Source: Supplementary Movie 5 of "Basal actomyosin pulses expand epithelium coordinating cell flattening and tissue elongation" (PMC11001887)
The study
The authors film the follicle cells, the epithelium covering the growing oocyte, in dissected living egg chambers during late oogenesis (about stages 10B to 12). They ask how the shape, area and position of these cells relate to actin and myosin at their basal side, the side facing the external matrix, and alter chosen regulators to test their role.

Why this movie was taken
It is one of a set comparing normal tissue with tissue in which one regulator is changed. Here the follicle cells express a dominant negative form of Rac1 (Rac1DN), which inhibits the small GTPase Rac1. The view is of the basal domains. Left panel: E-cadherin-GFP (E-cad, cell outlines). Middle: LifeAct-RFP (F-actin). Right: merge, E-cadherin green and LifeAct red, with an arrow from posterior (P) to anterior (A) on the first frame. The printed clock is in minutes, 0' to 120', with 25 frames, so about 5 min apart. Scale bar 10 µm. Egg chambers are slightly flattened for imaging.

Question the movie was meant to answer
With Rac1 inhibited, do the outlines, basal area, position and basal F-actin of the follicle cells change over two hours, and if so how, when and where?

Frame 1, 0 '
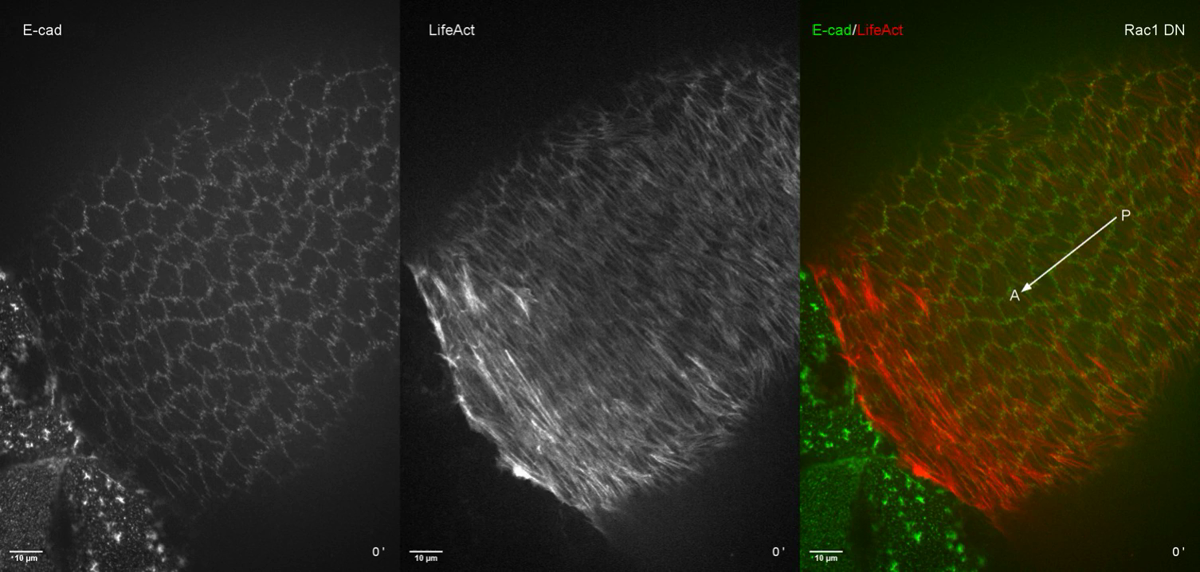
The follicle cells form a one-layer epithelium around the oocyte, with their basal side against the basement membrane. There, actin and myosin assemble into parallel bundles resembling stress fibres. In other work on this tissue, these bundles run around the egg chamber, across its long axis, and their contraction helps restrain its girth while the oocyte grows and receives nurse cell cytoplasm. Rac1 normally promotes branched actin and protrusions through SCAR/WAVE and Arp2/3, and can influence the balance with Rho-driven contractility. Inhibiting it therefore tests whether basal shape, area and position depend on that control.

At the start, the sheet is continuous: E-cadherin outlines closely packed polygonal cells with wavy, punctate contacts, and no gaps are evident. LifeAct shows basal F-actin aligned across the anterior–posterior arrow in most cells, so the bundles and their shared orientation are present despite Rac1DN. F-actin is not uniform, however. The cells nearest the nurse cells carry thicker, brighter bundles, and an intense actin band marks the anterior edge, while central cells have finer, weaker fibres. The anterior enrichment probably marks higher tension, but LifeAct does not report myosin or force, and curvature may dim some regions. One frame cannot show whether Rac1DN caused this pattern, or whether cells are contracting or moving.

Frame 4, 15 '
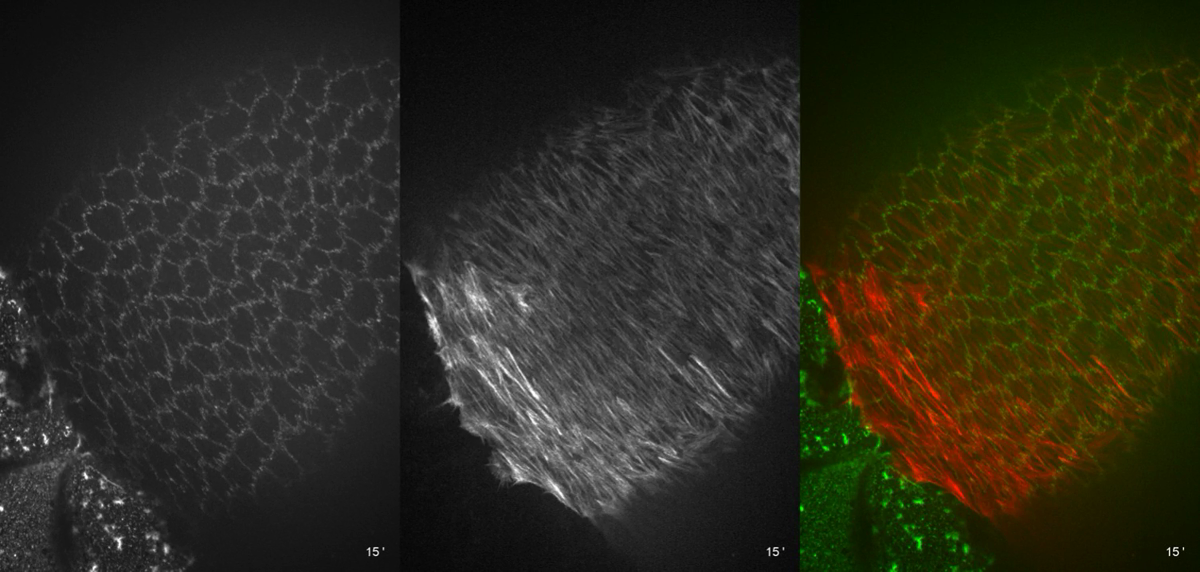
The Rac1DN follicle cells keep their packing and position over these 15 minutes while their basal actin remodels, most visibly at the anterior. E-cadherin outlines the same closed polygons, with no clear neighbour exchange, gap or sustained change in basal area, and the sheet's front stays next to the nurse cells.

Within the anterior cells, the bundles stay oriented across the A–P axis, but F-actin shifts among them. The intense actin accumulation on part of the anterior margin weakens and the edge band becomes thinner and less even, while long bundles just behind it stand out more sharply. A patch in one cell a few rows back fades by 5–10' and is bright again at 15', so this actin fluctuates rather than steadily builds up. Basal actomyosin pulses on a scale of minutes are known from earlier stages of this epithelium; 5-minute sampling cannot show whether this is the same rhythm. Bundle turnover therefore continues under Rac1DN, so far without visible net contraction or migration.

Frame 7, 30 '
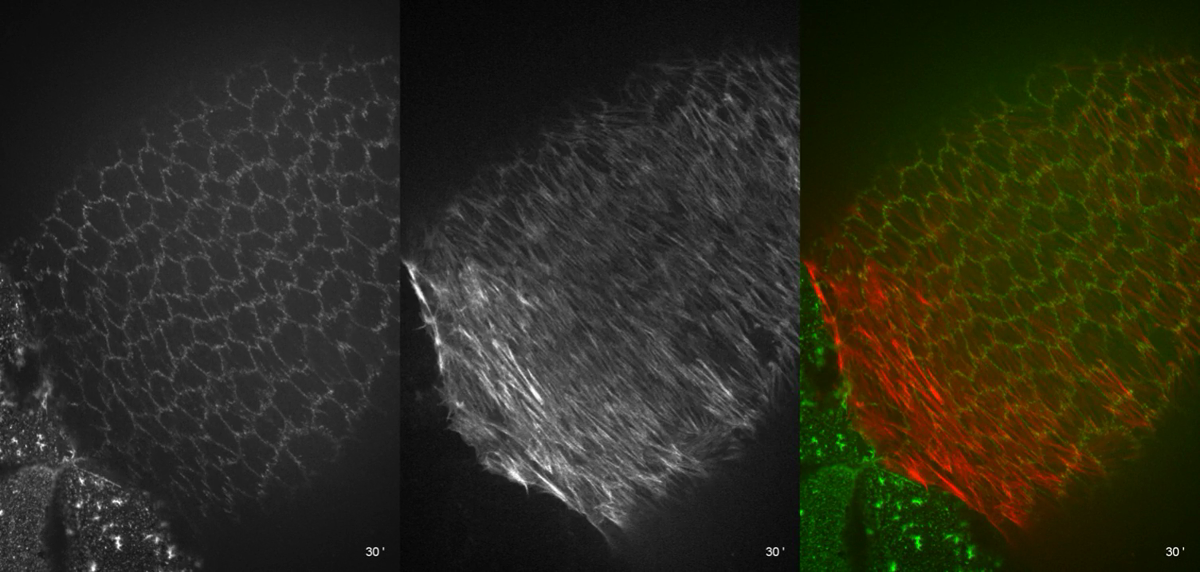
The leading follicle cells gather F-actin at parts of their anterior margin and begin to widen basally, while packing across the sheet stays the same. At one end of the margin, beaded, uneven actin at 15' becomes a thicker, smoother cable by 25' and persists at 30'. Toward the other end, bundles also align along the edge, whereas the stretch between stays thin and bears short actin spikes. The earlier thinning of the edge was therefore not a lasting loss. Linear bundling, perhaps with myosin, could produce these cables, but local folding of the edge could also stack actin in view.

Behind the margin, the fluctuating patch disperses by 25' and returns only weakly, while long transverse bundles nearby persist through turnover. E-cadherin shows no clear neighbour exchange or gap. Two front cells whose outlines can be followed are about 20% larger than at 0' (roughly 70 to 80 and 90 to 105 µm²), whereas cells two rows behind have not grown. The margin creeps forward by at most a few µm, alongside the nurse cells. Rac1DN thus still permits bundle and edge-cable assembly, and early widening of the front row.

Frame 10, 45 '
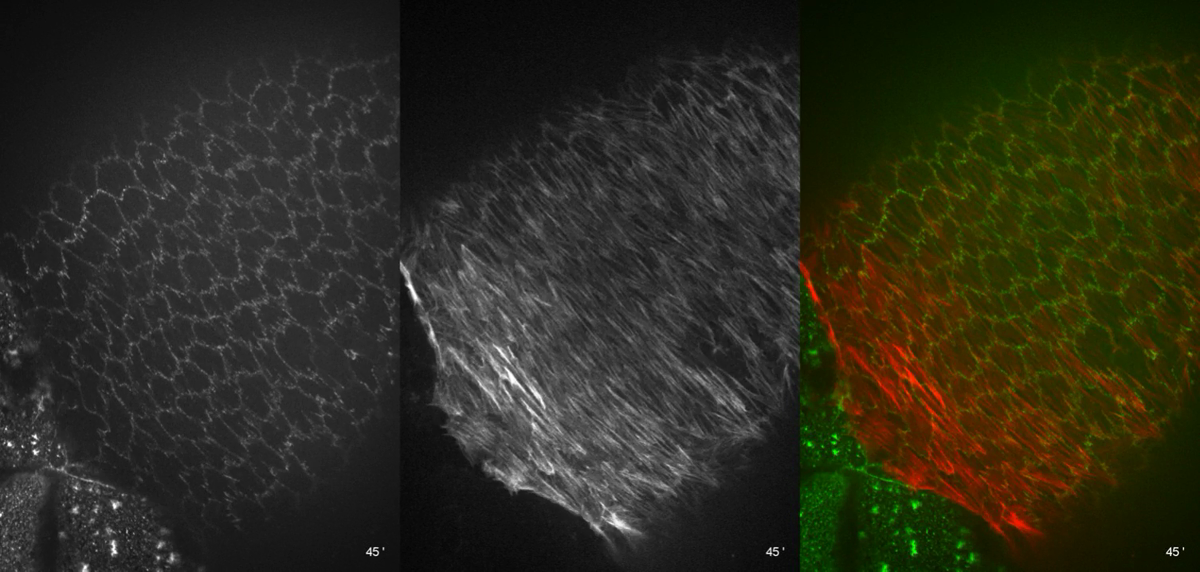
The Rac1DN follicle cells keep redistributing basal F-actin while their basal faces slowly enlarge across the sheet. A few rows back, the long transverse bundles blur at 35', then reassemble by 40–45' into fewer, thicker cables. Filaments probably merge or are drawn together by myosin, while neighbouring bundles thin. At the margin, one end keeps its smooth cable, but the middle cells hold a diffuse actin meshwork with a scalloped, short-spiked edge, and the thick edge bundle beyond them loosens. The spikes could be filopodia or retraction fibres; residual Rac1 or other actin nucleators could support the meshwork.

Away from the front, transverse fibres look somewhat more distinct and better aligned by 45', perhaps a modest rise in bundling, though focus could contribute. Neighbours stay together, but traced outlines gain another 5–8% in area within these 15 minutes. Front cells widen along A–P, whereas cells farther back broaden across it and the two flanks move apart. Growth of the oocyte beneath or flattening of the chamber could spread the sheet this way. The margin has crept only 2–4 µm since 0', and the nurse cells shift anteriorly by about as much.

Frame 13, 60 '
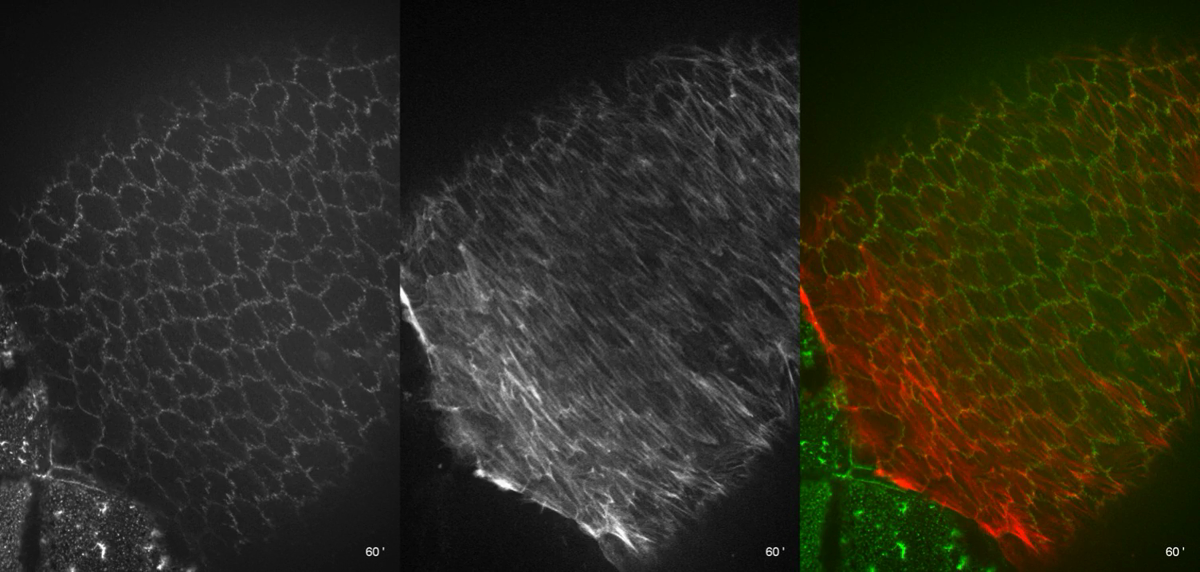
The front cells now lose their thickest basal bundles as they broaden, while a new actin cable assembles on the free edge. A few rows back, the cables that had merged by 45' thin from 50' and are short, weaker strands by 60', so that bundling was transient. Over the same period, the middle of the margin, previously a spiky meshwork, gains a dense edge segment at 50' that thickens by 60'; the older cable at the other end persists. Between them, one broad front cell's basal face becomes nearly free of fibres. Filaments probably disassemble or relax locally while others bundle at the edge, though LifeAct cannot show actual transfer.

By 60', F-actin also marks anterior cell borders, and E-cadherin contacts look more continuous; cortical actin may be more exposed as bundles thin, or the focal plane slightly deeper. Traced cells are now about 17% larger than at 0', and several front cells 30–60% larger, so bundle loss accompanies basal widening, as expected if the bundles had restrained it. Neighbours remain together. The margin lies about 5–6 µm anterior of its start and the nurse cells have withdrawn by a similar distance, so the front is not clearly crawling over them.

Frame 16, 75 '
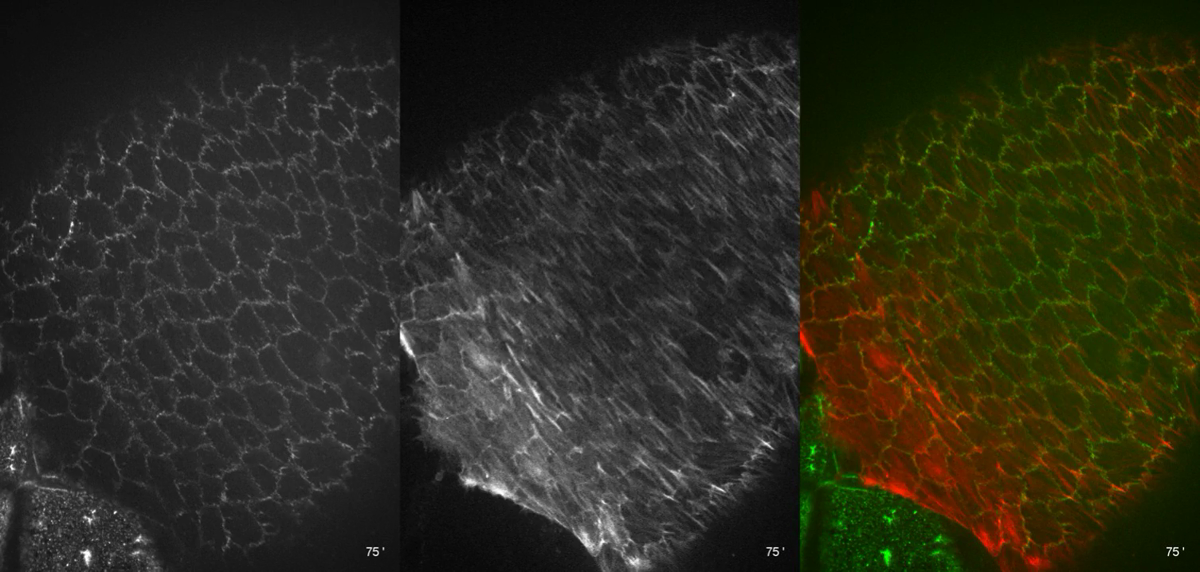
The front cells rebuild their basal bundles and partly lose them again within 15 minutes, and the sheet's front begins to move anteriorly faster. Strands a few rows back thicken from 65' into sharp, transverse cables by 70', and the front cell that looked nearly free of fibres fills with actin. By 75', only some thick cables remain, while a diffuse actin meshwork and cell borders dominate the front rows. Bundles probably disassemble locally, leaving finer cortical actin. However, E-cadherin also sharpens at 75', so a slightly deeper focal plane may exaggerate this loss.

One cell behind the margin gains a diffuse actin patch by 70' that remains at 75'. The older edge cable thins and shortens; the newer one thins at 70', then looks broader again. The margin advances 3–9 µm in this interval, depending on place, after creeping 5–6 µm in the first hour, while central cells stay put; the nurse cells withdraw about 5 µm. Front cells keep their neighbours and stay broader than at the start, while the central sheet's enlargement is levelling off. Rac1DN thus permits repeated bundle assembly and a spreading front, but this is not proof of coordinated contractile pulsing or active crawling.

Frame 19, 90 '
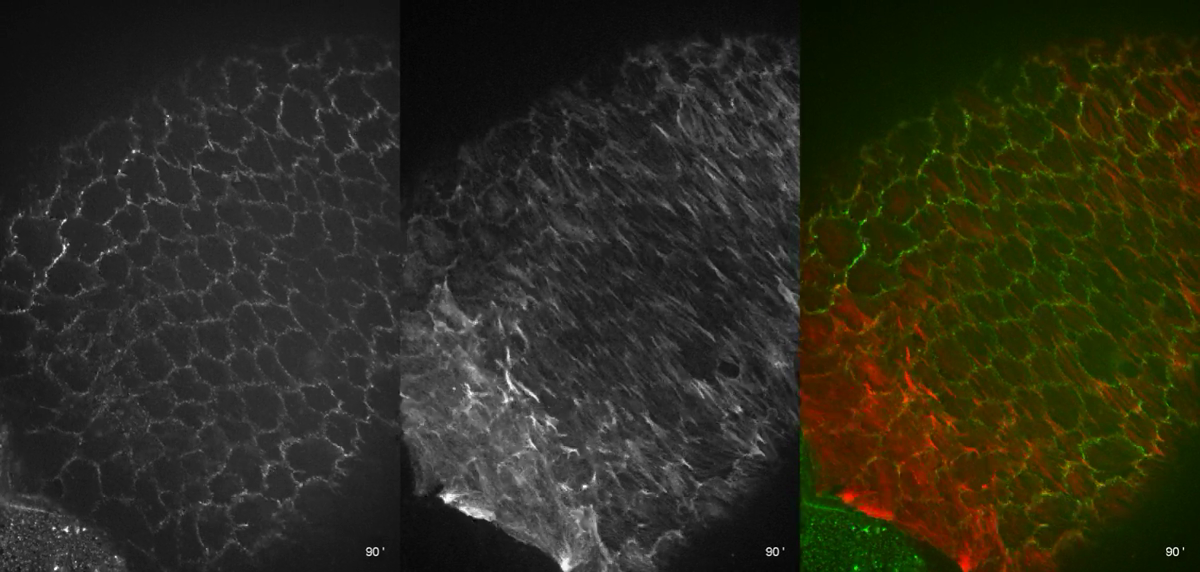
The front cells go through another round of bundle assembly and loss, and the sheet's front moves clearly into the space the nurse cells give up. By 85', fine transverse fibres refill the front rows and a dense, star-like actin focus forms behind the margin. By 90' that focus has dispersed, and the long cables have become short, bent strands within a diffuse meshwork. Local disassembly or severing, or anchorage lost at bundle ends, could produce this. E-cadherin is slightly fainter in the front rows at 90' than at 75', so a deeper focal plane is a weak explanation this time.

The margin advances roughly 5–10 µm in these 15 minutes, while central cells move only about 1 µm, so the front rows are pulling ahead of the sheet. The nurse cell surface withdraws with the margin. Nurse cells shrinking as they empty could draw the front along, as could slight rotation of the flattened chamber, so this is not clear active migration. On one flank, E-cadherin contacts brighten. The newer edge cable persists; the older one is no longer in view. Neighbours stay together, and transverse fibres elsewhere remain; central cells no longer enlarge.

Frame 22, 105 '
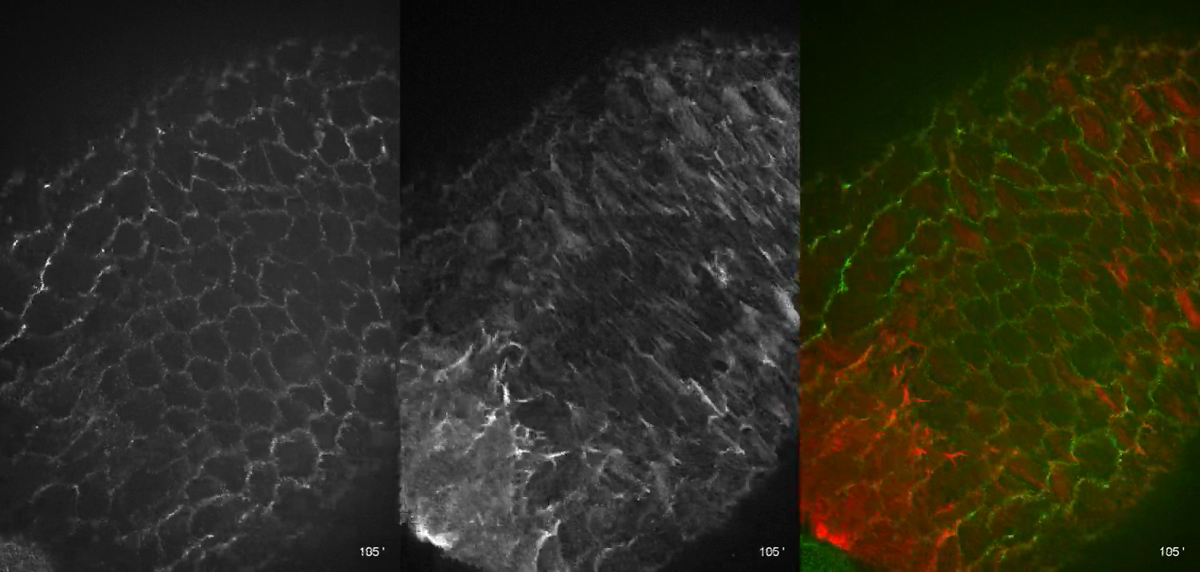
The front cells give up most of their remaining transverse bundles, and the order spreads unevenly: by 100–105' their basal F-actin is a nearly uniform meshwork, sharply bounded against dim cells behind. Along that boundary, actin gathers into short, bright, branched strands, some turned toward the A–P axis. These may be collapsed bundle remnants, or retraction fibres where basal edges pull back from matrix or neighbours. Central fine fibres also fade, although the picture itself softens here and exaggerates this. Cells farther back keep aligned fibres, and some gain thick cables or dense basal patches, so this is not uniform bleaching. In the authors' wild-type movie (Supplementary Movie 4), posterior cells have lost most fibre alignment and visibly enlarged by this clock time; staging may differ between the two.

The anterior displacement continues at nearly 1 µm per minute: the margin advances about 14 µm, central cells about 2 µm, and the visible nurse cell area shrinks. Along one flank, E-cadherin contacts shift anteriorly and straighten into longer, brighter lines along A–P, as expected if cells are stretched or the chamber rolls. Front-row E-cadherin is too faint to judge basal area; elsewhere outlines remain closed, without clear neighbour exchange. Passive drag remains possible.

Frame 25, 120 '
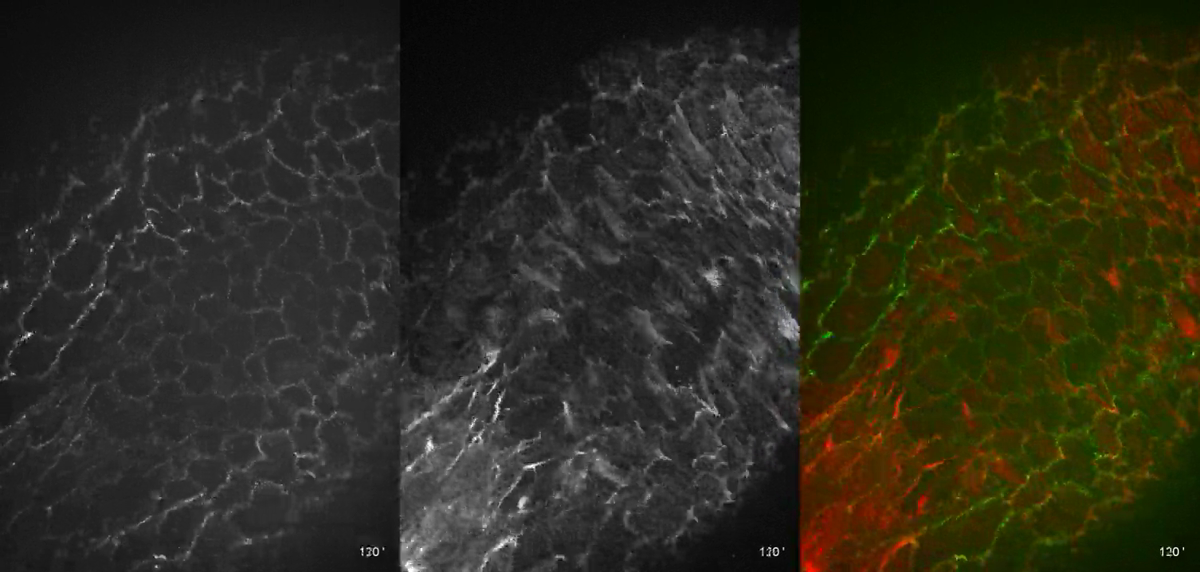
The front cells now appear drawn out along the A–P axis, and their actin follows. From 110' the short, branched strands at the boundary with the dim cells separate and straighten. By 115–120' they form several long, roughly parallel strands running toward the nurse cells, at a steep angle to the original bundles. Tension along A–P could align filaments or stretch cell borders rich in actin; E-cadherin lines elongate the same way on both flanks, favouring stretch, though folding or rolling of the sheet could look similar. The visible nurse cell area and bright edge actin leave view, so the anterior displacement continues.

Central cells show fewer fine transverse fibres and fainter E-cadherin, but the picture is softest here, so part of this loss is not biological. Cells farther back retain thick bundles, and neighbours stay together.

Over two hours, then, Rac1DN cells kept remodelling basal actin; front cells widened from the first half hour, and a slow anterior creep became fast from about 75'. By 120' the posterior cells of the wild-type movie have enlarged and lost nearly all fibre alignment, whereas here they keep their bundles, suggesting that Rac1 supports posterior bundle loss and expansion. One movie of each cannot prove it, nor separate active migration from passive drag.

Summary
Follicle cells cover the oocyte as a sheet joined by E-cadherin. Their basal actin bundles run across the A–P axis and, in other work, act like a corset that shapes the egg [PMC7961075]. With Rac1DN, bundles were present and aligned at 0', strongest in the anterior rows and along the nurse-cell margin. From 0' to 75' the front cells repeatedly assembled, thinned and rebuilt bundles and edge cables. Meanwhile front cells widened along A–P, cells farther back broadened across it, and the margin crept 5–6 µm anteriorly by 60'. From about 70–75' the margin sped up to nearly 1 µm per minute, and the nurse cells withdrew alongside it. By 90' the long anterior bundles had broken into short, bent strands, and by 105' a meshwork dominated the front. By 120' actin strands at its boundary and E-cadherin outlines on the flanks ran along A–P, as if stretched. Posterior cells kept their bundles. Rac1DN therefore did not prevent bundle assembly or anterior displacement, whose driving force remains unknown.

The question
Largely answered for this egg chamber. F-actin changes most at the front: transverse bundles (0', 30') thin by 60', fragment by 90' and give way to meshwork and A–P strands by 120'. Position changes slowly to 60' and fast after 75', at the anterior; central cells move only a few µm. Basal area rises modestly: traced cells are about 17% larger by 60' and 20% by 75', several front cells 30–60%, while some cells just behind them do not grow. Chamber flattening and changing curvature could add to this. Outlines stay closed, without clear neighbour exchange or sheet-wide contraction. In the wild-type movie (Supplementary Movie 4), posterior cells lose nearly all fibre alignment and enlarge much more by 90–120'; here posterior fibres persist and those cells barely grow. This suggests that Rac1 supports posterior bundle loss and expansion, but it is one movie of each and their stages may not match exactly. Active migration cannot be separated from passive drag.

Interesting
First, the bright anterior meshwork ends at a sharp cellular boundary (90', 105'), and a bright anterior zone was already there at 0'. This could mark a distinct follicle cell fate, such as the centripetal cells beside the nurse cells, or different LifeAct or Rac1DN expression. The boundary is clear, its cause is not; a fate marker and a second, independently expressed actin reporter would test this.

Second, strands along this boundary reorient from across the A–P axis to within about 25° of it (90–120'). Tension may align them, or folding may mimic it. I am confident in the reorientation, less in the cause; laser cuts in both directions, with full z-stacks, would test tension.

Third, coarse E-cadherin-GFP puncta over the nurse cells persist to about 80' and are largely gone from the shrinking visible area by 90–95', leaving fine grain; one nurse cell was fine-grained from the start. The grain resembles the E-cadherin spot junctions described between anterior follicle cells and nurse cells [PMC13199287]; the coarse puncta might be vesicles or aggregates. A changed plane could explain their loss, so I am not confident. Volume imaging with endosome and junction markers, and blocking nurse-cell dumping, would test this and whether emptying draws the follicle cells forward.

